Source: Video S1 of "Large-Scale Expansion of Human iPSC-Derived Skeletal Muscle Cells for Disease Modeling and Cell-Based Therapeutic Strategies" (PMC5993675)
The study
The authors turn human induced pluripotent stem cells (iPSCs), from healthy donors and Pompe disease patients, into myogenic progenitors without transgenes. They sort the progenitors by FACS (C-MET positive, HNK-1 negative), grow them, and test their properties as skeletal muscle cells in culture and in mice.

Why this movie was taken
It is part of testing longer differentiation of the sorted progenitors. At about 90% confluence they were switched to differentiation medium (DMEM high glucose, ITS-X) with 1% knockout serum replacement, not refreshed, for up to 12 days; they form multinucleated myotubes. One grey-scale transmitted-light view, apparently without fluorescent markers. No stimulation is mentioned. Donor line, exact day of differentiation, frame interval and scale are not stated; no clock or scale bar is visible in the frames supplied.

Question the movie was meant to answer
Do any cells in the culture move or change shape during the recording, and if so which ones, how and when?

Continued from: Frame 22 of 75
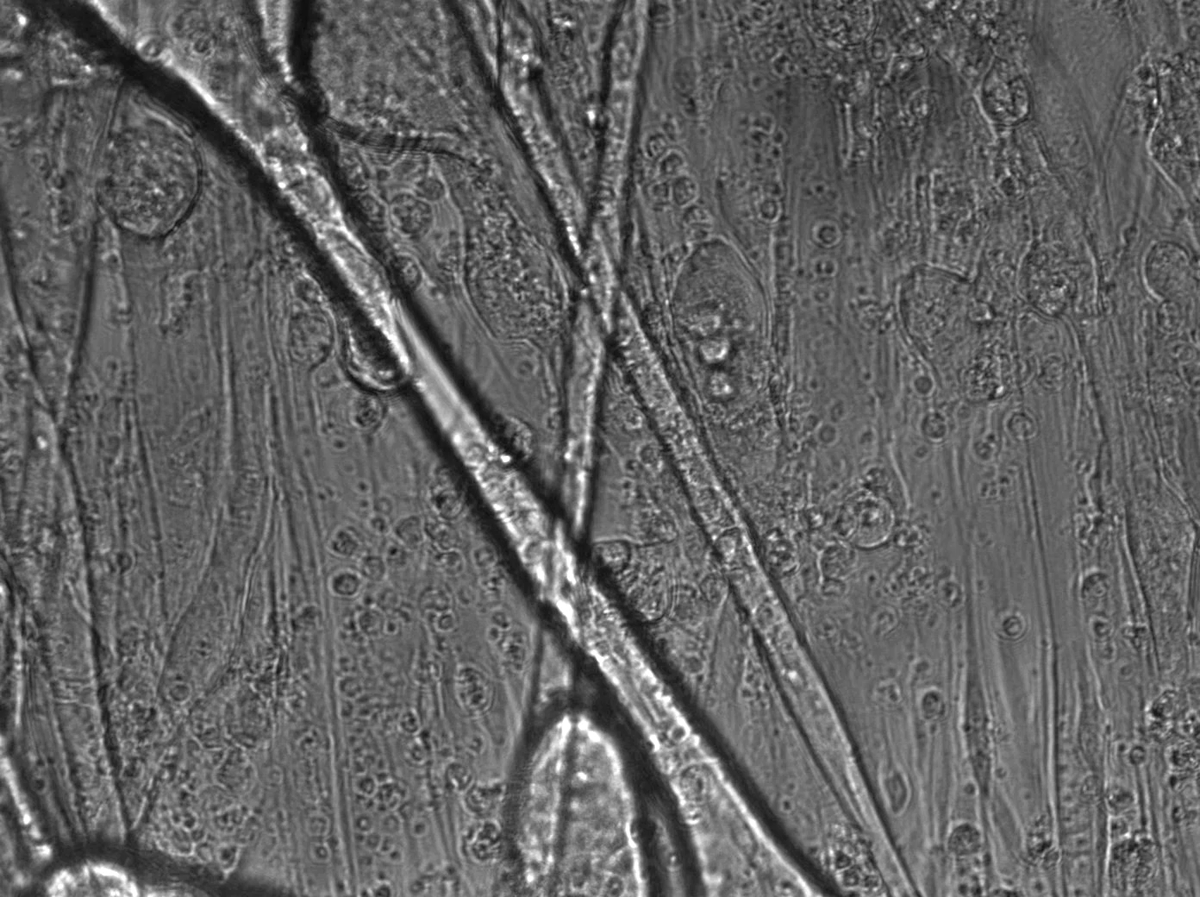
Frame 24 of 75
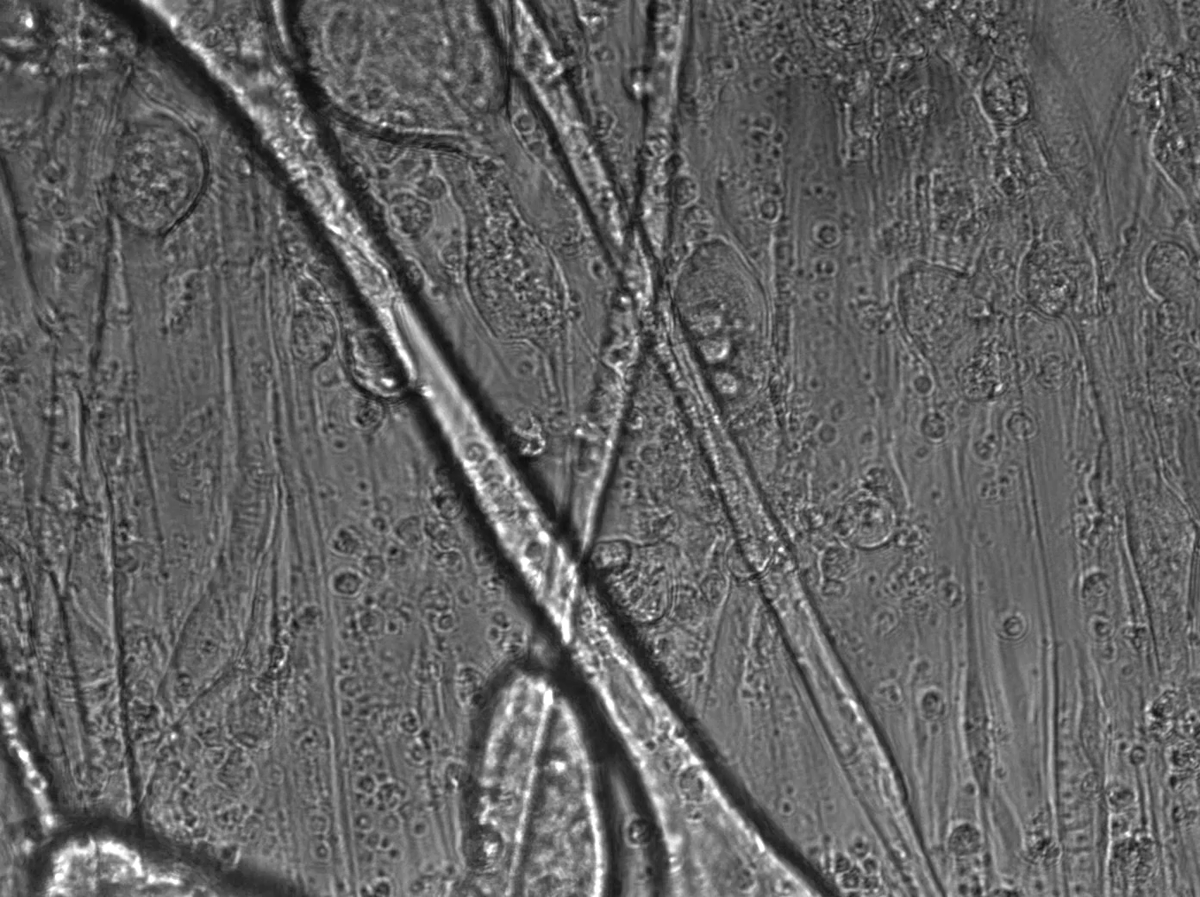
The third twitch is already passing into relaxation, with the cells letting go in a familiar order, probably as the sarcoplasmic reticulum takes calcium back up and stretched attachments recoil. The crossing pair swings away from the thick myotube in two similar steps. The thick myotube's upper part barely moves in the first interval and makes most of its return in the second, while its lower part shifts modestly the opposite way around a nearly fixed middle. Its lag is now about one interval, so the delay recurs but varies.

The blunt-ended myotube moves sideways and forward, covering most of the strand. Its midline travels with it, suggesting the strand is attached to this cell, or that the line is a fold or a border between two fused or adjacent myotubes.

The far-edge myotubes shift inward again during relaxation, and the swollen cell below them also advances. They may contract later or be pulled by cells outside the field. Flat cells mostly stay put.

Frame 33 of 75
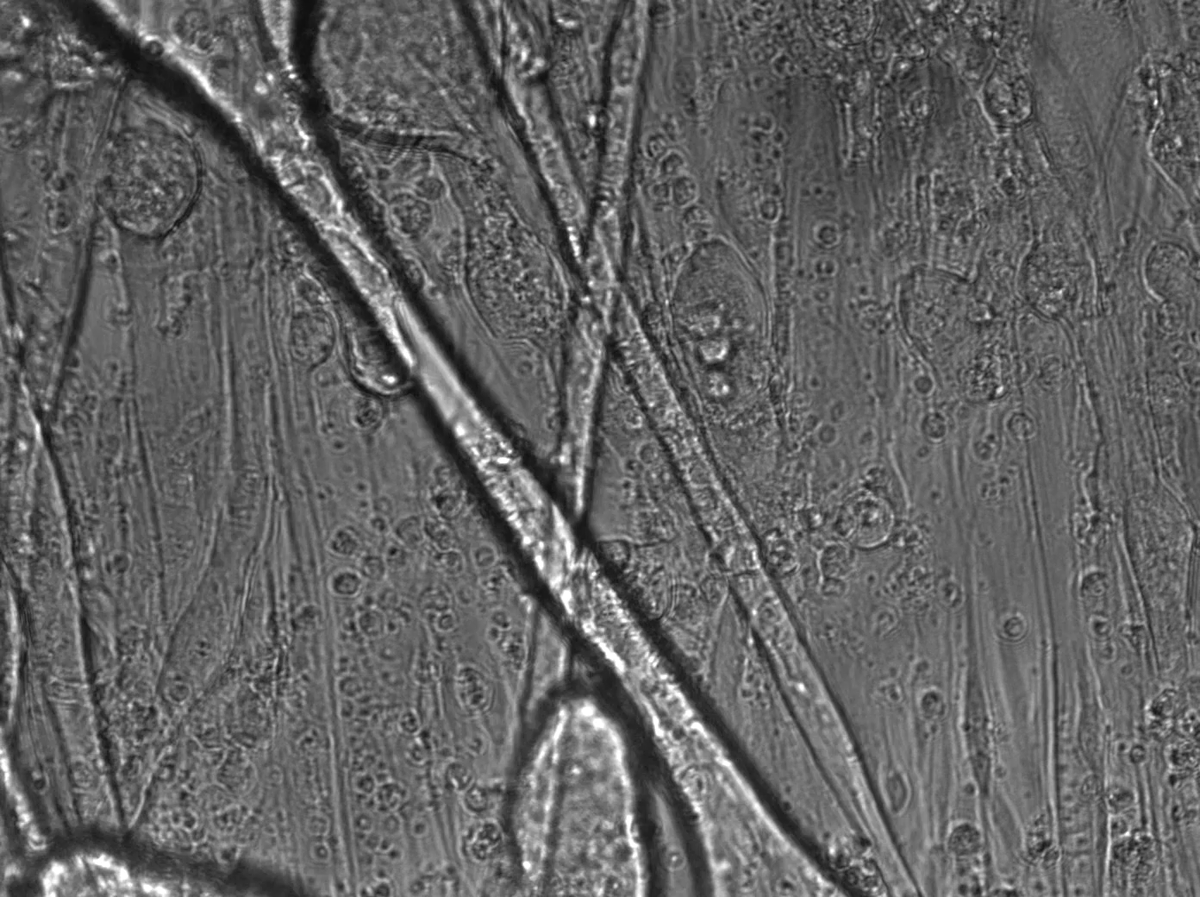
The main group rests and then contracts a fourth time, probably because another spontaneous membrane excitation has released calcium. Relaxation tails off in small movements by frame 29 and the group is almost still through frame 32. At frame 33 the thick myotube's upper part swings away from the crossing pair, its lower part the opposite way, and the pair is drawn in, within one frame interval. The rest was longer than before, which weakens my suggestion of regular pacing.

The far-edge myotubes swing back outward from about frame 26 onward, slowing by frame 32, while the main group barely moves. This looks like the slow relaxation of their own delayed contraction after the third twitch, and repeats what they did after the first. They are therefore probably a separate contractile group, set off soon after some main twitches.

The strand of cells beyond the pair shortens only weakly this time. The blunt-ended myotube retreats toward the thick one, exposing a wider tip strand that continues along its side, with the midline now off-centre. That favours a separate thin myotube running beside or beneath it. Fine cross-ridges on the thick myotube may be folds from shortening, or striations. Most flat cells stay put.

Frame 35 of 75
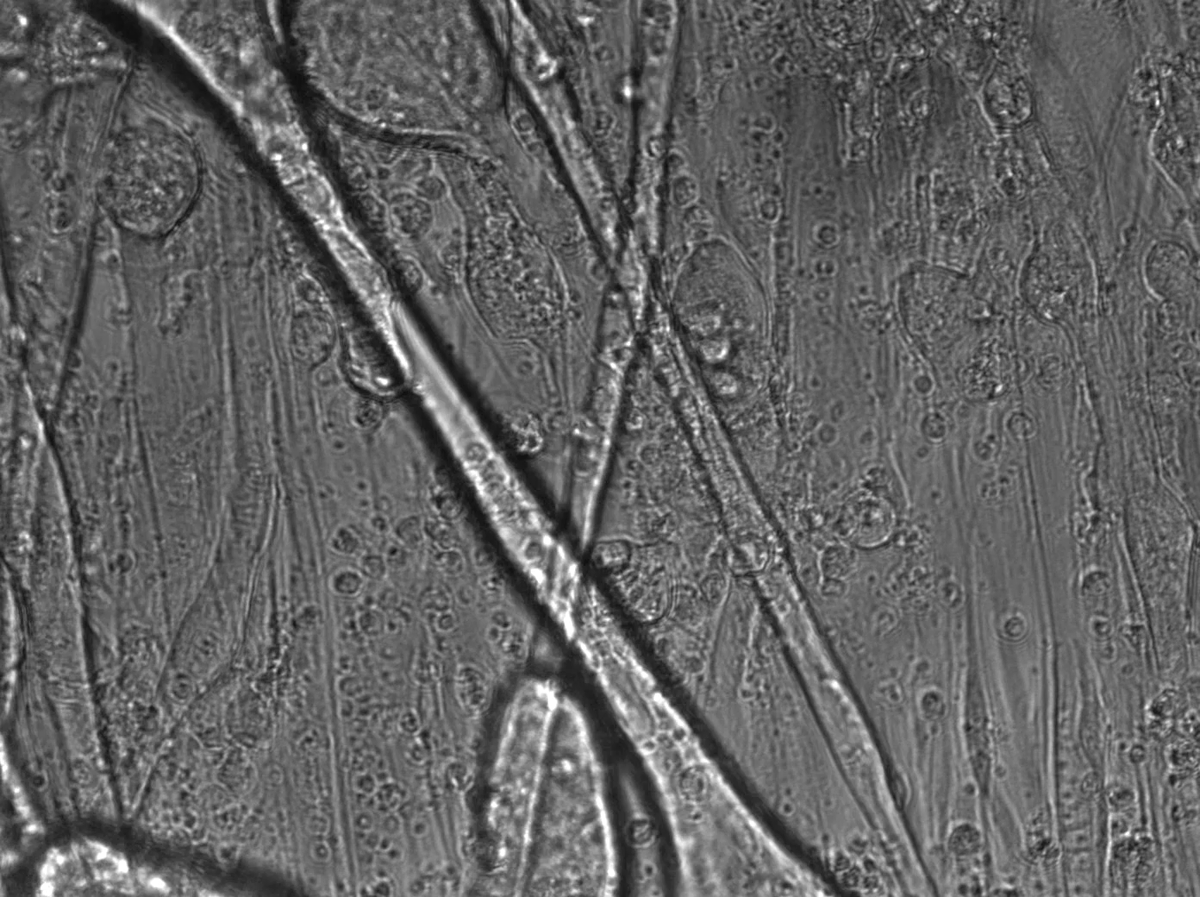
The fourth twitch gives way to relaxation within two frame intervals, again unevenly, probably as calcium returns to the sarcoplasmic reticulum and stretched attachments recoil. The crossing pair moves back away from the thick myotube, slightly at first and more in the second interval, while that myotube's lower part retreats the opposite way. Its upper part and side arm swing clearly farther from the pair in the first interval, as they did early in the second relaxation, uncovering more of the large granular body beside them, and only then begin to return. That recurring lag of about one frame favours stable differences in force or loading along the network.

The thick myotube's fine cross-ridges largely disappear as it relaxes, and longitudinal lines and round, probably nuclear outlines become clearer. This favours folds from shortening over striations, though rolling through focus could contribute.

The blunt-ended myotube moves sideways and covers much of the strand. Its midline travels with it and reaches the tip, so two closely joined myotubes or a fold now seem likelier than an independent one beneath. Far-edge myotubes and flat cells barely move.

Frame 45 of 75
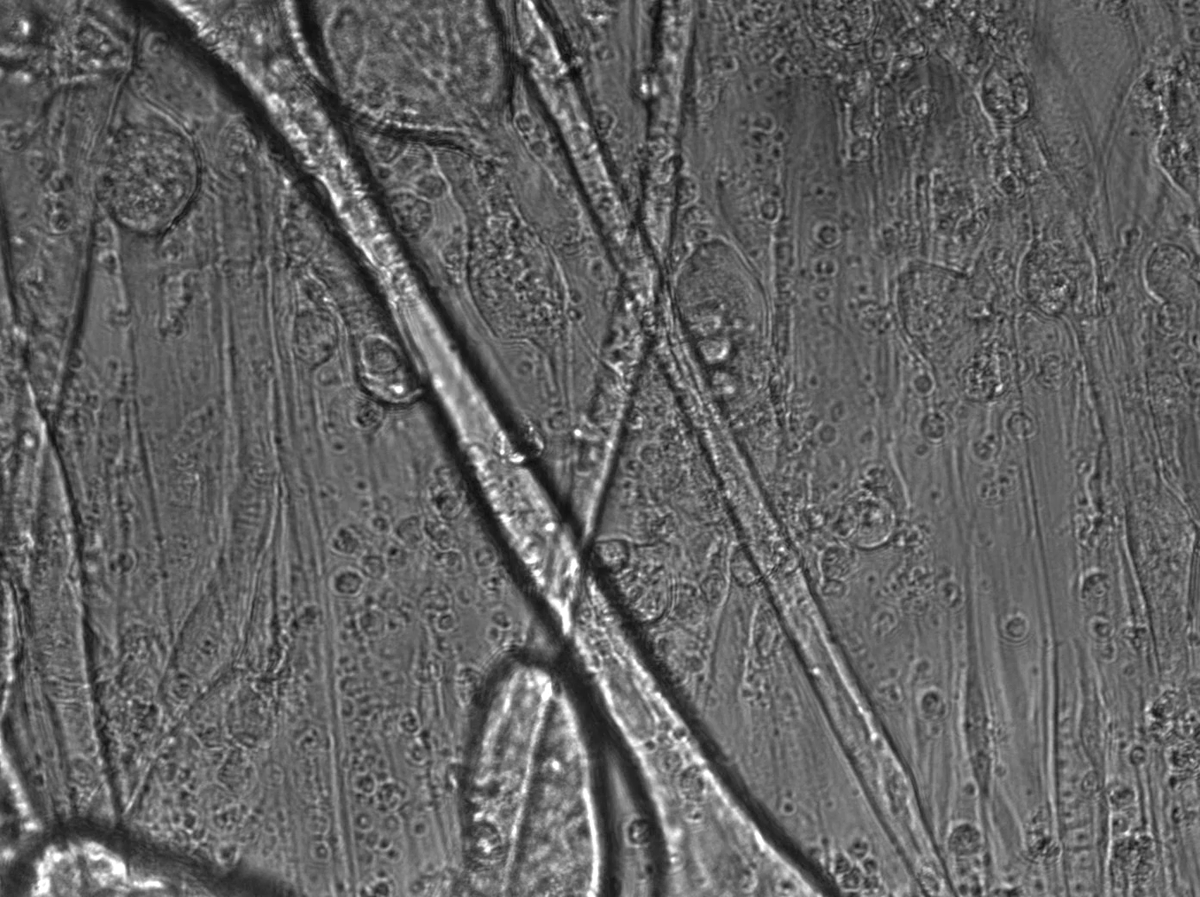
The myotubes finish relaxing and then stay quiet, probably because calcium has returned to the sarcoplasmic reticulum and no new excitation has reached threshold. The lagging upper part of the thick myotube and its side arm do most of their return by frame 37, swinging toward the crossing pair, covering part of the granular body again and exposing the rounded body on the other side. The pair moves the same way, while the thick myotube's lower part shifts slightly opposite. After that there is only slow creep, consistent with viscoelastic recoil, until near frames 43 and 45, when the whole thick myotube takes two small steps toward the pair. These are too small to call twitches and may be weak local contractions or an attachment giving way.

The blunt-ended myotube advances past its frame 35 position and covers most of the strand, its midline travelling with it.

At least 12 frames have now passed since the fourth contraction began, without a fifth. The first intervals were 8, 9 and 12, so firing is irregular or slowing, which points to unstable spontaneous excitability rather than a steady pacemaker; the cause is not visible. Far-edge myotubes and flat cells barely move.

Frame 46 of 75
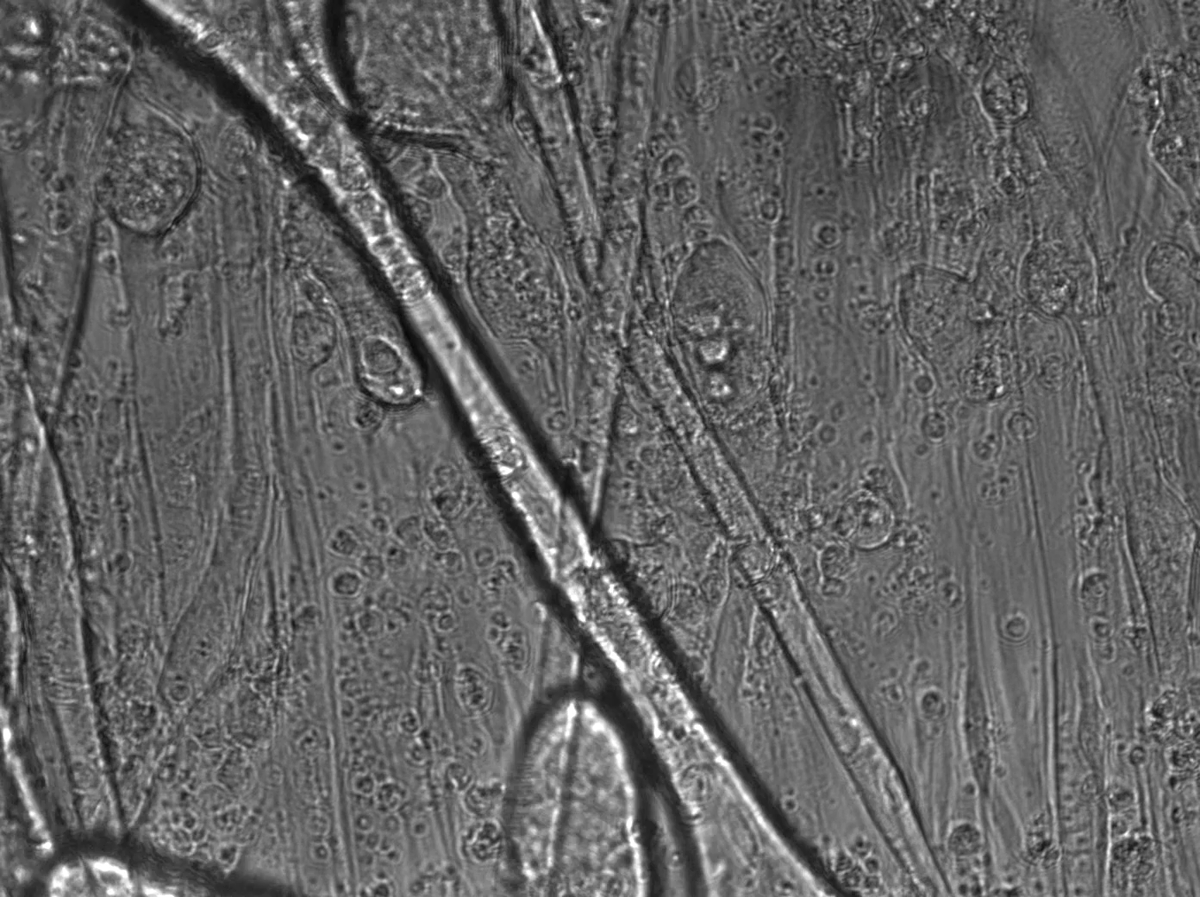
The myotubes contract a fifth time, within one frame interval, probably because another spontaneous excitation has released calcium from the sarcoplasmic reticulum. Their preserved contractility means the long pause was not permanent failure. The pair is drawn toward the thick myotube and the blunt-ended myotube retreats toward it, re-exposing the strand, as before. But the thick myotube's side arm, upper part and middle now shift toward the pair together with its lower part, and only the outer margin of its top end moves slightly away. The stretch that swung outward in earlier twitches is therefore not being pulled out, so whatever pulled it there, perhaps a cell above, probably did not fire or fired weakly.

A small refractile body on the thick myotube passes from its right margin to near its left. Part of this is the myotube moving under it, but the body also moves the opposite way, with the pair, so the myotube may roll or a neighbour may tug the body. Rolling could also explain why a row of round, probably nuclear outlines becomes clearer in its upper part.

The far-edge myotubes and swollen cell shift slightly inward without a visible lead. The strand of cells beyond the pair does not shorten, and most flat cells stay put.

Onsets are now 8, 9, 12 and 13 frames apart, favouring progressive slowing over random firing; the cause is not visible.

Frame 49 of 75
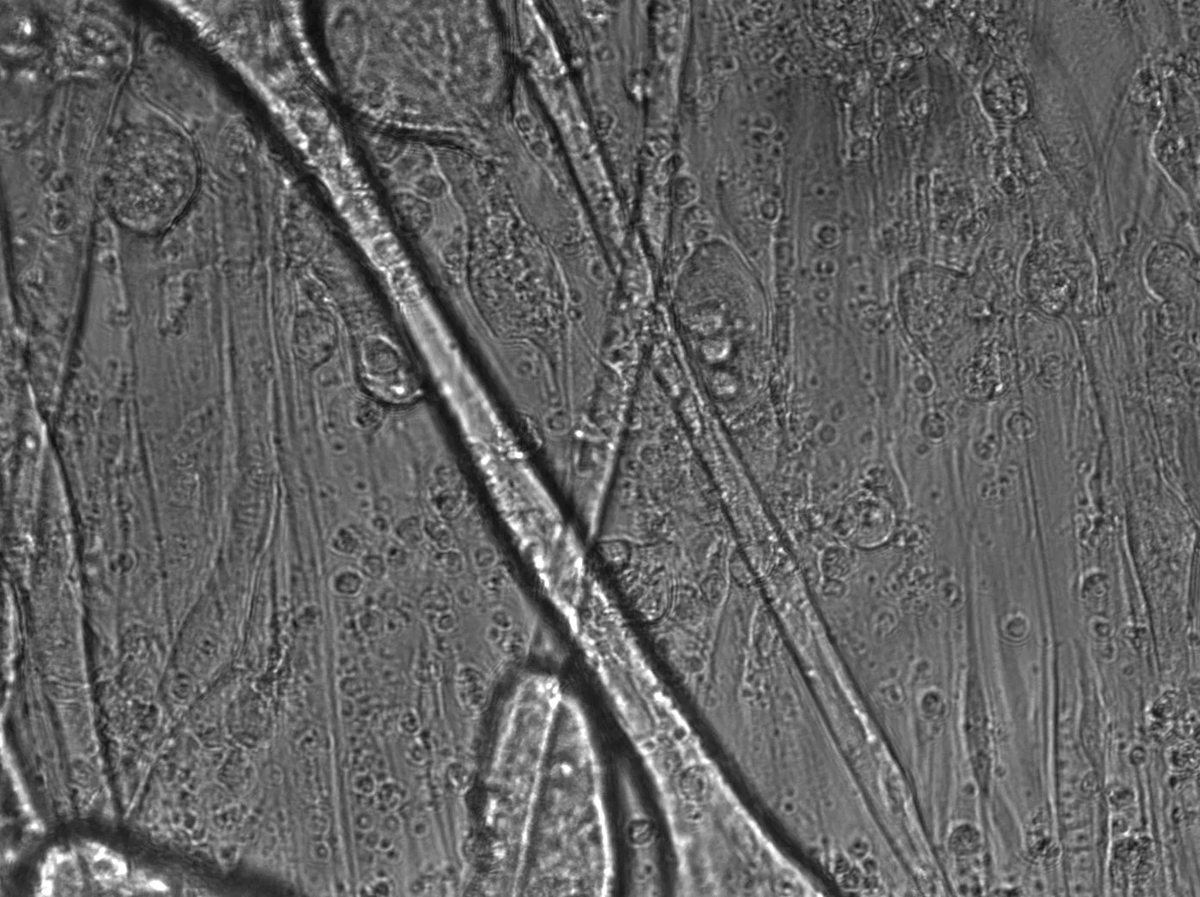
The fifth twitch relaxes fully, probably because calcium is being pumped back and stretched attachments recoil, so contraction and release both survived the long pause. The crossing pair moves back away from the thick myotube mainly in the first two frame intervals and barely in the third. The blunt-ended myotube hardly moves at first, then swings sideways and forward over most of the strand in the later intervals. The whole thick myotube, including its upper part and side arm, shifts back away from the pair, mostly in the last two intervals, and by frame 49 lies close to its position before the twitch. Moving away from the pair is here a return, because this twitch had pulled that stretch inward; the outward lag of the side arm seen after most earlier twitches is absent.

The small refractile body passes back across the thick myotube toward its right margin as that stretch shifts the opposite way, while the row of probable nuclei becomes less distinct. This reversal fits rolling with each twitch, or a neighbour tugging and releasing the body. The far-edge myotubes and swollen cell shift only slightly outward, and most flat cells stay put.

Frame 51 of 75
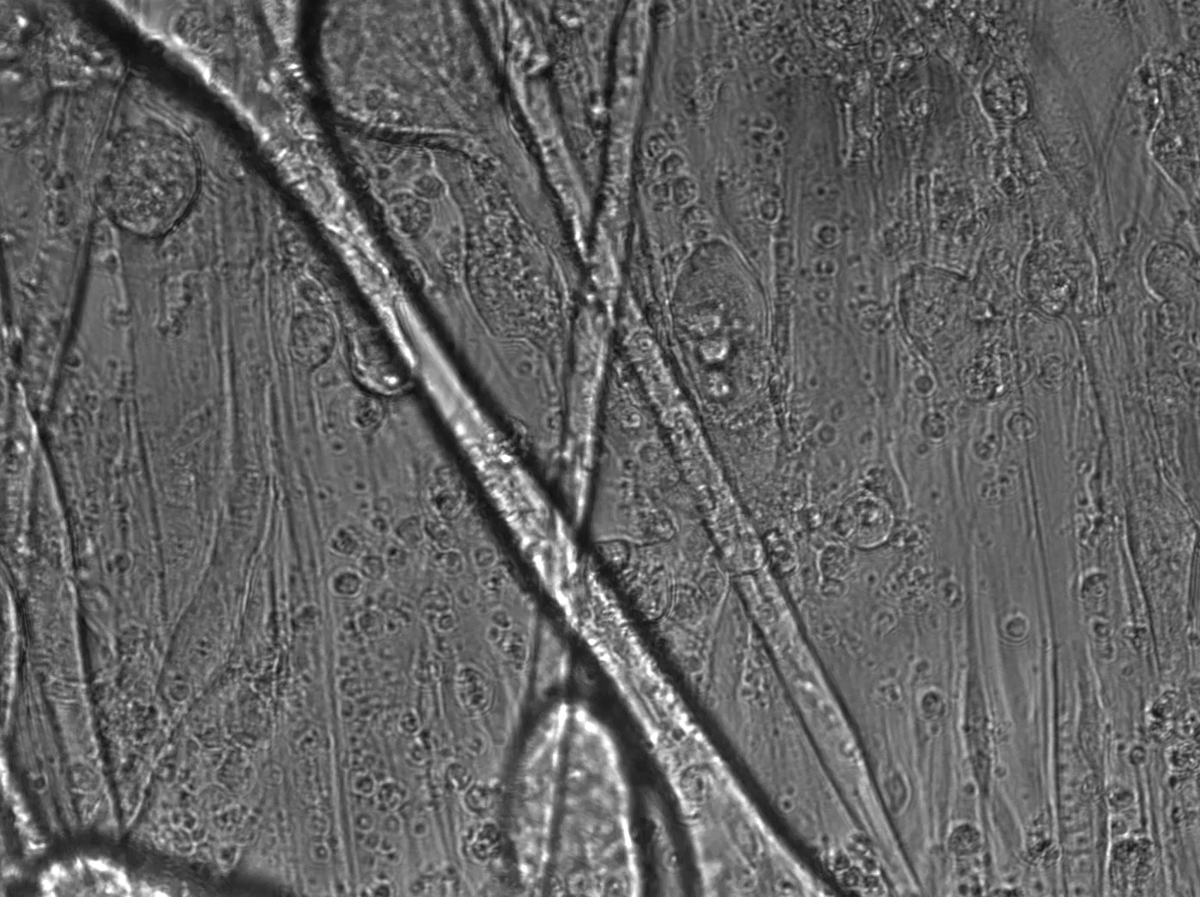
The myotubes contract a sixth time, only about five frames after the fifth onset, probably because the membrane has already recovered and fired again, releasing calcium from the sarcoplasmic reticulum. This short interval contradicts the progressive slowing I favoured; spontaneous firing now looks irregular.

The main group moves little through frame 50, then jumps within one interval. The thick myotube's upper part and side arm swing away from the crossing pair, as in the first four twitches but not the fifth, and its lower part shifts the opposite way, while the pair is drawn in and the blunt-ended myotube retreats toward the thick one, its tip narrowing and the strand re-exposed. The thick myotube now partly covers the rounded body that lay exposed at frame 49. The same cells can therefore be pulled in two different patterns, probably depending on which neighbours fire.

Its upper stretch changes from cross-ridged to lengthwise streaks, while fine ridges show farther down. Perhaps one stretch is pulled taut as another shortens, though rolling could contribute. The far-edge myotubes shift slightly outward without a visible lead. The strand beyond the pair again fails to shorten, and most flat cells stay put.

